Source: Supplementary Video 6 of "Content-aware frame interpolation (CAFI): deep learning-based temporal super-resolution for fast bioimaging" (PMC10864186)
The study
The authors apply two neural networks, DAIN and Zooming SlowMo (ZS), that predict an image between two consecutive frames of a microscopy time-lapse, and compare the predictions with real frames that had been removed.

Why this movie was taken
It is the fibronectin test case. Fluorescently labelled fibronectin of A2780 cells (grey) was filmed on a spinning-disk confocal microscope; the recording comes from Kaukonen et al. (2017). No drug or genetic treatment is stated. Every second frame was removed, then predicted again (2x temporal interpolation). After a title card, four panels show the same field: Ground Truth (all real frames, top left), Input (reduced series, bottom left), CAFI (DAIN) (top right) and CAFI (ZS) (bottom right). The CAFI panels contain computed frames. A clock is printed in each panel; its units and the frame interval are not stated. Scale bar 10 µm in the full view, 3 µm in the zoomed view.

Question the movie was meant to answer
How do the series with predicted frames compare with the real recording and with the reduced input, in motion and in image detail?

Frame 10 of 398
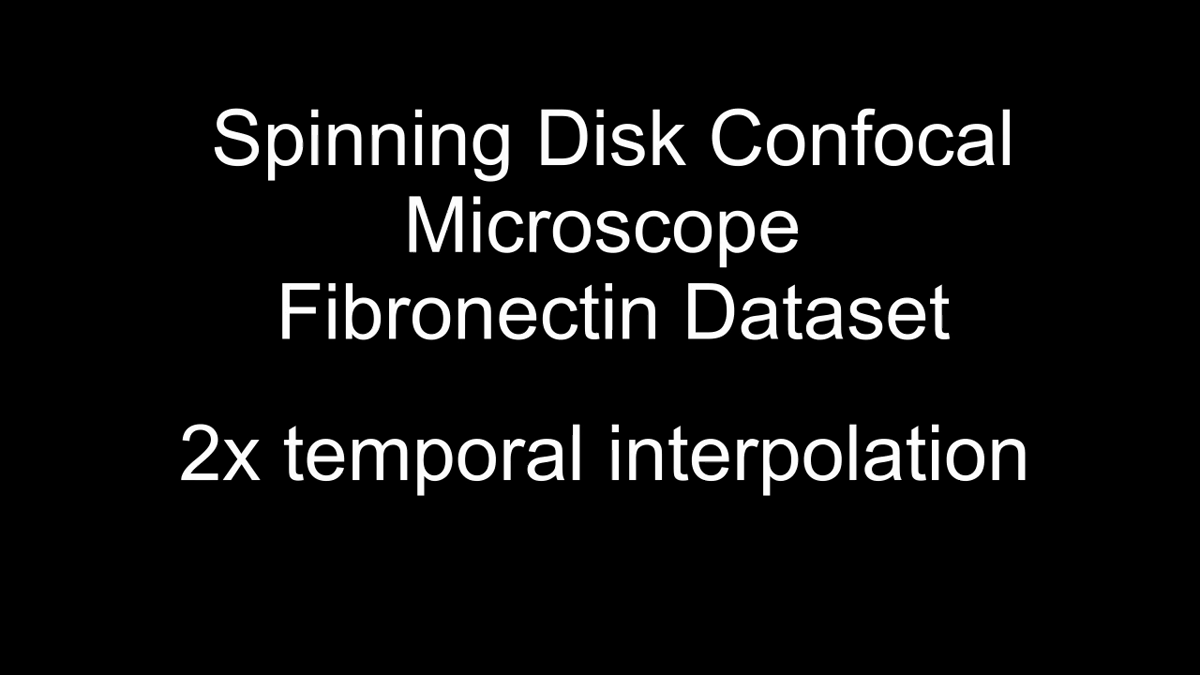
The system is a fibronectin matrix together with A2780 ovarian carcinoma cells, which grip and pull on it. Fibronectin is a secreted dimeric glycoprotein. In other adherent cells, α5β1 integrins bind its RGD site and link it through talin and vinculin to contractile actomyosin; the resulting tension stretches the dimers, exposes hidden self-association sites and lets them assemble into fibrils. Once built, the fibrils act as an elastic network: they bend, slide or align where a cell pulls and may recoil when it lets go. Cells can also internalise fibronectin with its integrins and recycle or degrade it. The source work, as I recall it, concerns fibroblast-derived matrices on which other cells migrate, so the A2780 cells probably remodel much of this fibronectin rather than make it all.

Since only fibronectin is labelled, cell activity will have to be inferred from fibre displacement. The test is whether frames predicted by DAIN or ZS recover that displacement and fine fibril detail when every second real frame is withheld; sudden recoil or crossing fibres should be hardest.

The state of the matrix is still unknown, because this frame is a title card naming the fibronectin dataset and 2x interpolation, with no cells or fibrils in view.

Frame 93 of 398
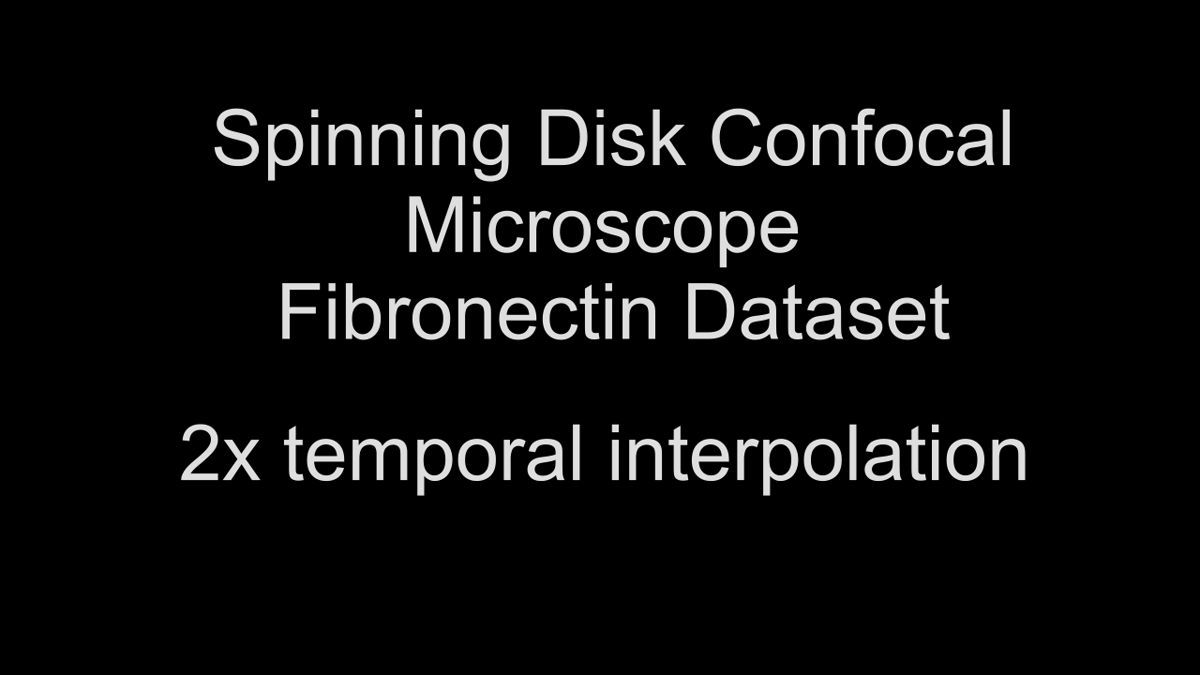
The fibronectin matrix and the A2780 cells have still not come into view: the title card has only begun to fade, and that dimming is a video transition, not a loss of fibronectin signal. Nothing can yet be said about fibril assembly, traction or uptake, and the video time spent on the card is not time elapsed in the culture.

When the panels open, the real recording should be read first, because only its fibre positions were all measured. Fibrils that shift together toward one point would suggest a cell pulling on a connected network, whereas small fibronectin spots moving independently of the fibres would fit internalised or loose material. The two behaviours probably test the networks differently, since a slowly bending fibre leaves a continuous path to interpolate, while a small spot may travel far between the retained frames and be misplaced or blurred.

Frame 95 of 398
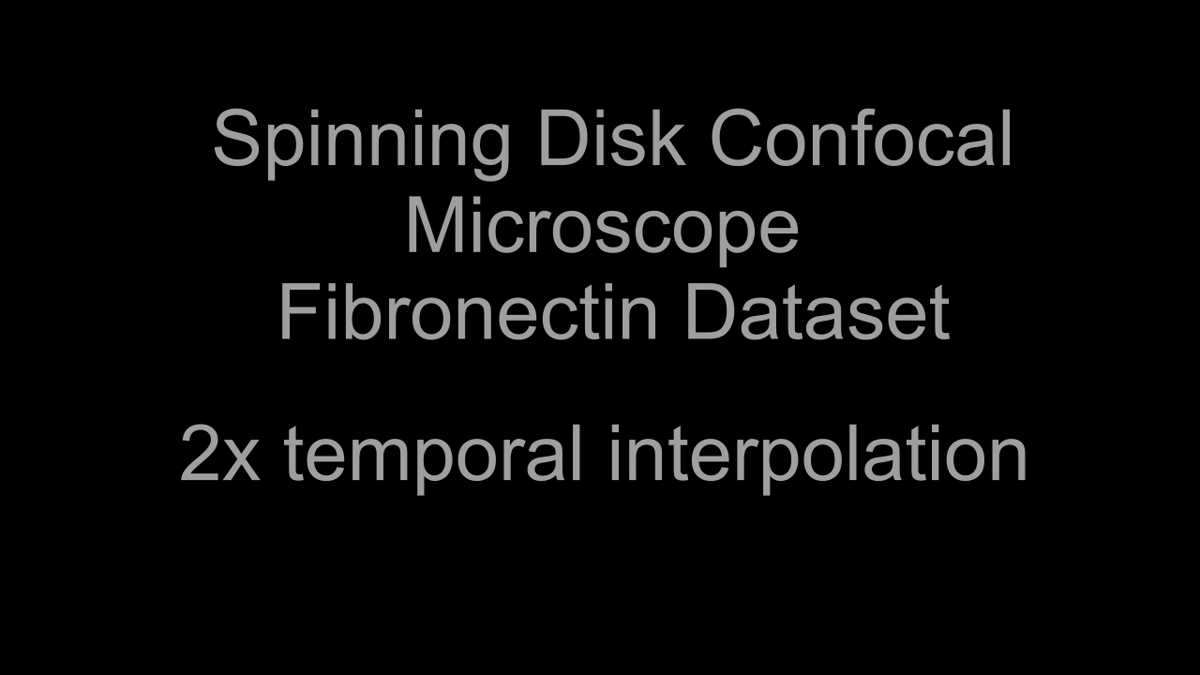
The fibronectin matrix and the A2780 cells remain out of view, because the title card is only fading further; this interval adds no evidence about fibril assembly, cell traction or uptake, and no culture time can be assigned to it.

One caution bears on the first view of the matrix. If the panels fade in as the card fades out, fibronectin will seem to brighten everywhere at once, and that should not be read as secretion or deposition. In other adherent cells, fibrils assemble locally at integrin adhesions over minutes to hours, so real deposition would probably appear as particular fibres lengthening or thickening beside a cell. Fibre positions and brightness are best taken as a baseline only once the display has settled and the printed clock can be read.

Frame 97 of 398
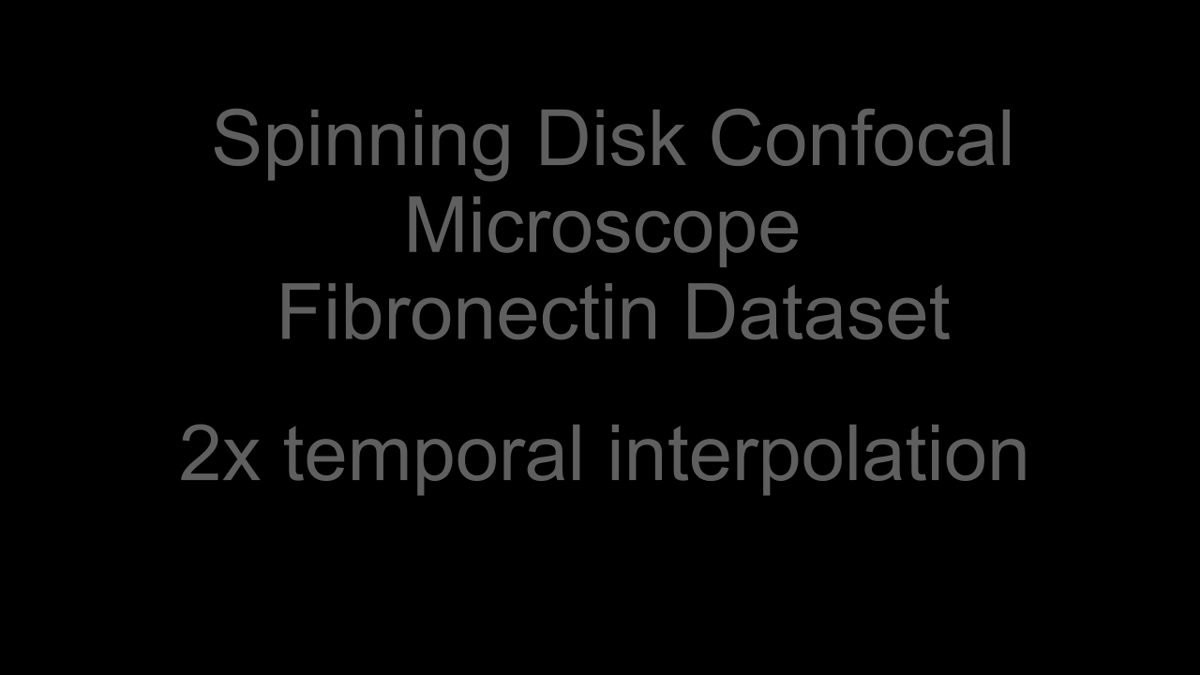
The fibronectin matrix and the A2780 cells are still not in view; only the title card has dimmed further, so this interval says nothing about whether the cells are pulling on, assembling or taking up fibronectin.

One point will matter when the matrix appears. Because the cells carry no stated label of their own, a gap between fibrils could be a cell body, a region the cells have cleared, or simply a place where matrix was never laid down or lies outside the confocal section. Movement should help separate these: a gap that travels while neighbouring fibres bend around or toward it would probably mark a migrating cell, whereas a gap that keeps its shape as the fibres stay still would more likely be a feature of the matrix itself.

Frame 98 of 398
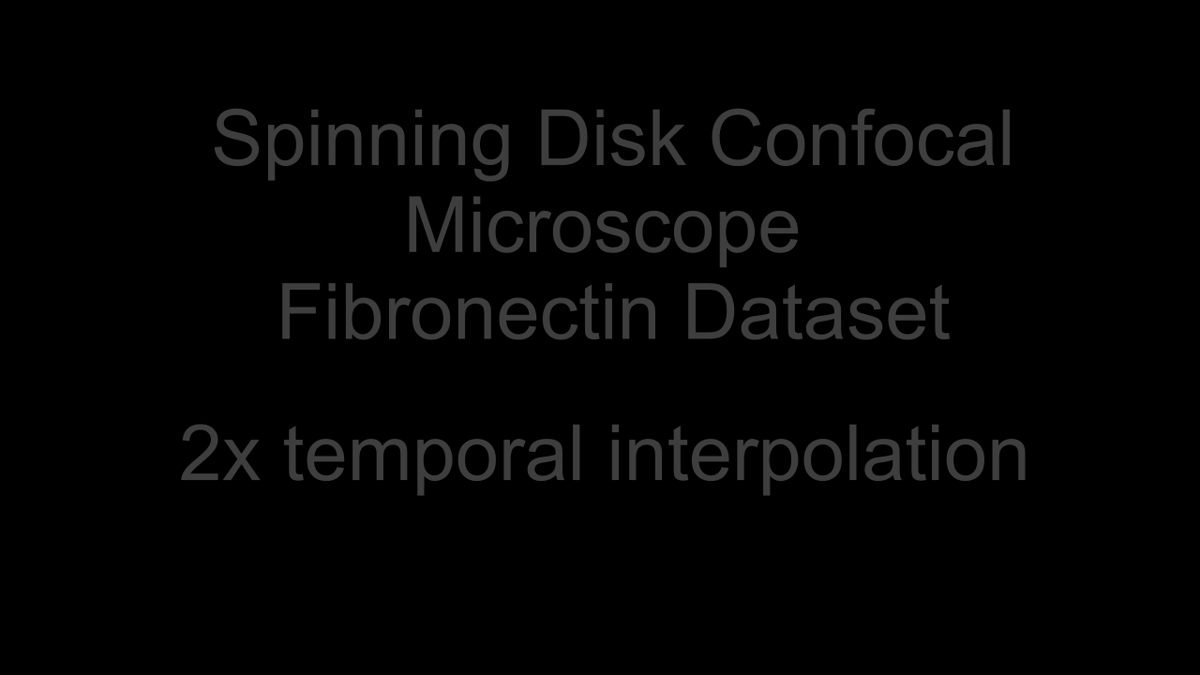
The fibronectin matrix and the A2780 cells are still hidden behind the fading title card, so this interval shows no traction, fibril assembly or uptake, and the state of the matrix remains unknown.

When fibres do appear, their movement will need one more check before it is credited to the cells. A pulling cell should displace the fibres it grips most and more distant ones less, because tension in a fibrous network spreads out and weakens with distance. Stage drift would instead carry every fibre the same way by the same amount, and a focus change would blur or sharpen fibres across the field. Only the uneven, local pattern would be good evidence for actomyosin force reaching fibronectin through integrins.

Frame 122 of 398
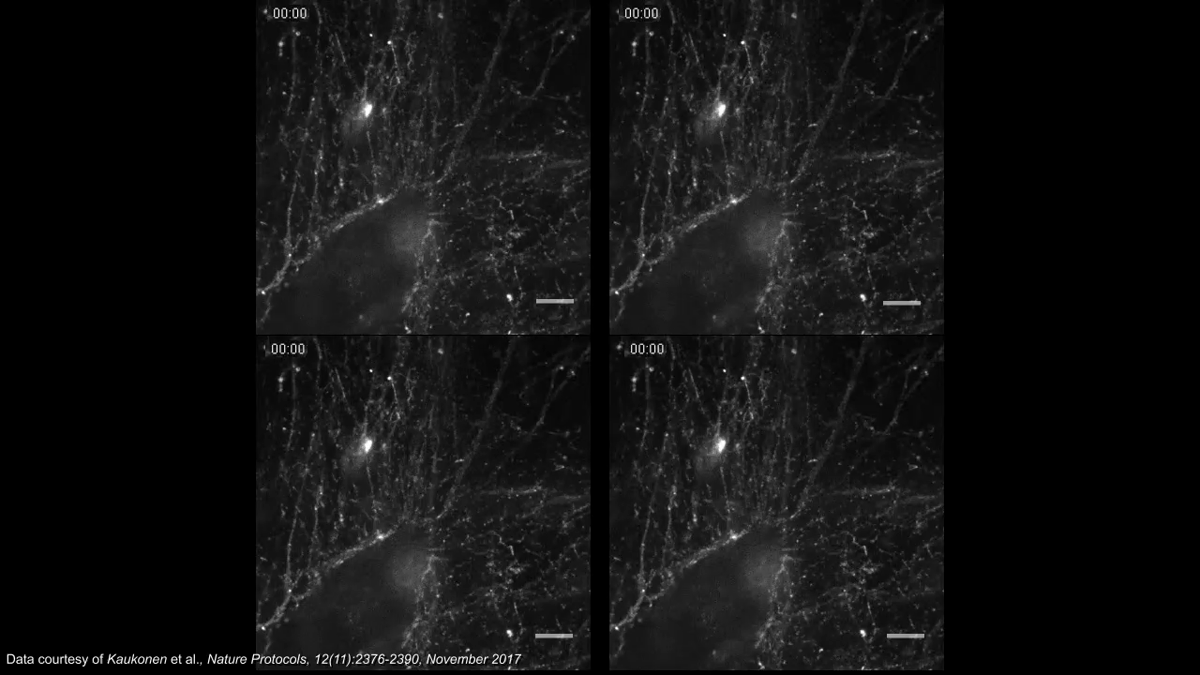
The fibronectin matrix is now in view as an already assembled network, with the clock at 00:00, so this is the baseline and no remodelling has been shown yet. Long, roughly parallel fibrils run toward the tip of a wedge-shaped area poor in fibres, while beyond its other side the fibronectin is mostly short, tangled strands and spots. A denser cable borders one flank of the wedge, and diffuse signal lies just inside its tip.

The wedge is probably a cell body, with fibrils gathered along its edge and the haze being internalised or out-of-focus fibronectin, but a bare patch of matrix is still possible. Fibres converging on its tip fit integrin-mediated pulling, although a still image cannot separate present tension from alignment left by the cells that built the matrix. The bright, haloed focus among the parallel fibrils may be a fibronectin aggregate or uptake by a cell.

The panels look closely alike, but motion prediction remains untested at this starting point.

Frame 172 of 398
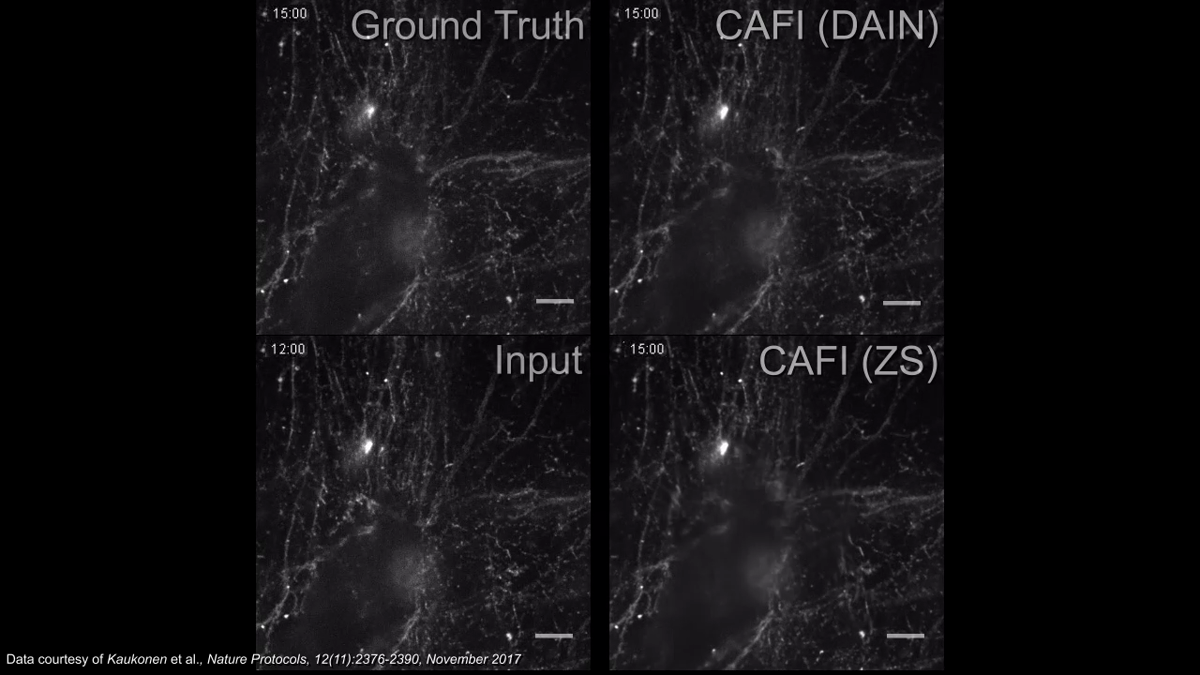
The wedge now behaves like a migrating cell that is pulling on the fibronectin, which makes a fixed bare patch unlikely. In the real recording, its tip holds roughly steady at first, then fibronectin just ahead of it starts to loop up at 09:00 and is crumpled by 12:00. By 15:00 the fibre-poor zone has pushed in among the parallel fibrils, and the cable on its flank has become fainter and broken up near the tip. On the opposite side, fibrils have gathered into an arched bundle converging on the advancing edge, probably drawn in by integrin-linked actomyosin. The crumpling could be local slack or compression by the protrusion. Distant fibrils barely move, which argues against stage drift, while the bright focus shifts by less than 1 µm and looks smaller at 15:00.

Real frames are three clock units apart, and the input still shows 12:00. At 15:00, DAIN keeps the bundle fairly sharp but does not fully reproduce the cleared tip, whereas ZS blurs both, so the fast, local remodelling is hardest to predict.

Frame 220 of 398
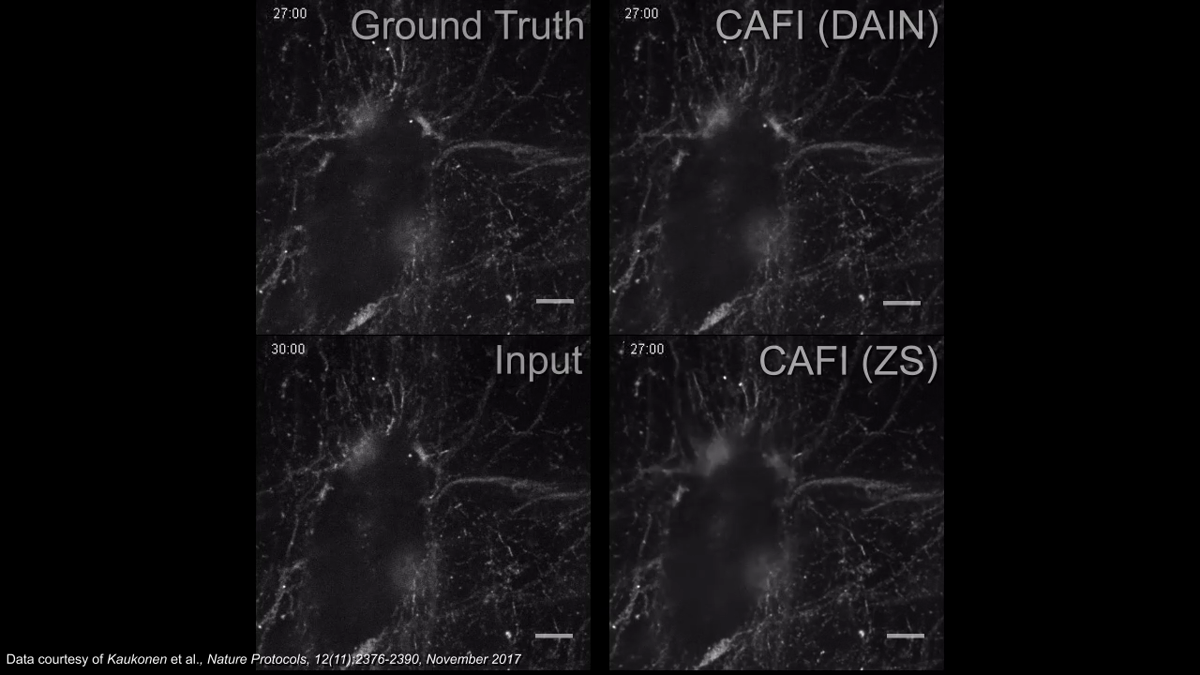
The cell keeps advancing and now seems to pull fibronectin in at several sites along its front, which strengthens the migration reading. In the real recording, a compact clump forms beside the arched bundle by 18:00 and persists as a short, thick streak at the front's shoulder, probably fibrils gathered at an integrin adhesion. By 24:00 the once-parallel fibrils ahead fan into the tip, and a second bundle converges from the opposite side. The fibre-poor zone has widened as the old flank cable broke into remnants, and dense fibronectin has collected at the rear margin. The haze that first lay inside the tip stays where it was while the tip moves on, so it is probably out-of-focus fibronectin rather than cargo.

The bright focus is bright at 18:00, much smaller at 21:00 and a diffuse haze by 24:00, as the front reaches it. The authors' z-series of this field (Supplementary Video 11) still shows it bright and compact in a neighbouring section at about this stage, so the cell probably displaced it relative to the focal plane rather than dissolving it or taking it up.

At 27:00, DAIN keeps the shoulder streak and converging fibrils fairly distinct, whereas ZS smears them and enlarges the haze.

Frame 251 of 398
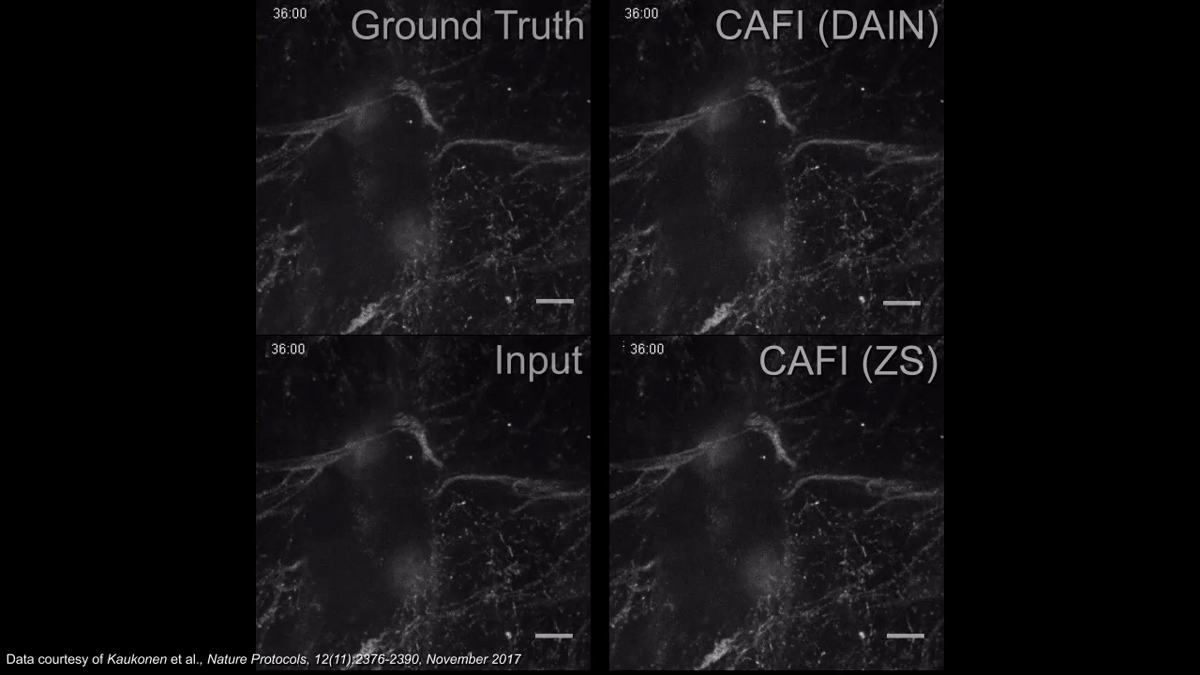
Thick fibronectin bundles replace the finer fibrils around the cell's front within two steps. From 27:00 to 30:00 the front creeps about 2 µm, but at 33:00 it has advanced nearly 5 µm further beneath a thin arch, and by 36:00 a thick curved band caps the tip in line with the shoulder streak. On the opposite flank, the converging fibrils and cable remnants give way to a long, branched bundle leading to the tip, and many parallel fibrils ahead have vanished. The arched bundle and the tangled strands beside it stay in place and in focus, arguing against stage drift or uniform defocus, so the change is local to the front.

Much of it is probably movement in depth. The authors' z-series of this field (Supplementary Video 11) includes a stack whose matching section resembles the 30:00 frame; a similar band and branched bundle already lie in sections to one side, and parallel fibrils persist in sections to the other. The cell has probably shifted a layered matrix through the focal plane, and integrin-linked traction may have gathered some fibrils as well.

At 33:00, DAIN appears to superimpose old flank remnants on the new bundle, and ZS blurs the front. Agreement at 36:00 tests neither network, because that real frame was retained.

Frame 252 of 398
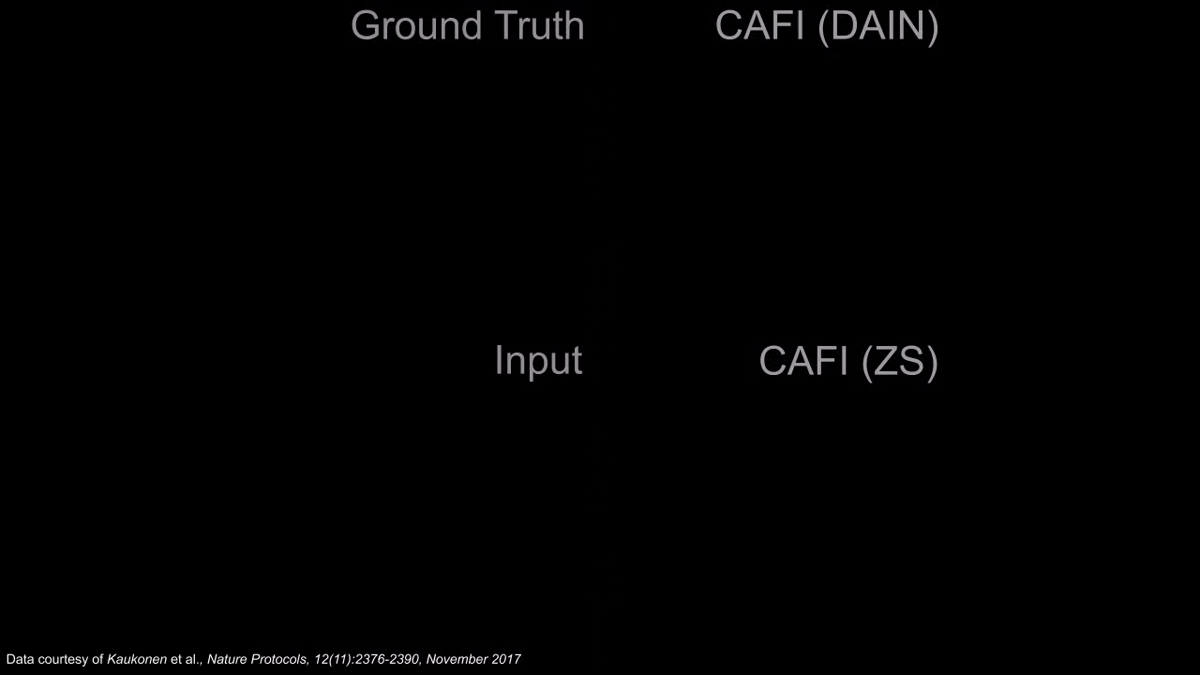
The fibronectin matrix and the cell inferred from it have dropped out of view all at once. The panel images and clocks are gone while the labels remain, so this is an edit in the video, not matrix loss, bleaching or cell detachment. The last measured state is therefore still 36:00, with a thick curved fibronectin band over the cell's front and a branched bundle leading to it. Whether that arrangement was stable, still tightening or about to recoil is not shown.

The zoomed view probably comes next. Its clock must be read first, because a replay from an earlier time would make the bundles seem to come apart when they had not yet formed. At higher magnification, fibrils that can be followed into the band would support gathering of existing matrix by cell traction, whereas fibrils that vanish without a path would leave breakage or movement out of the confocal plane open.

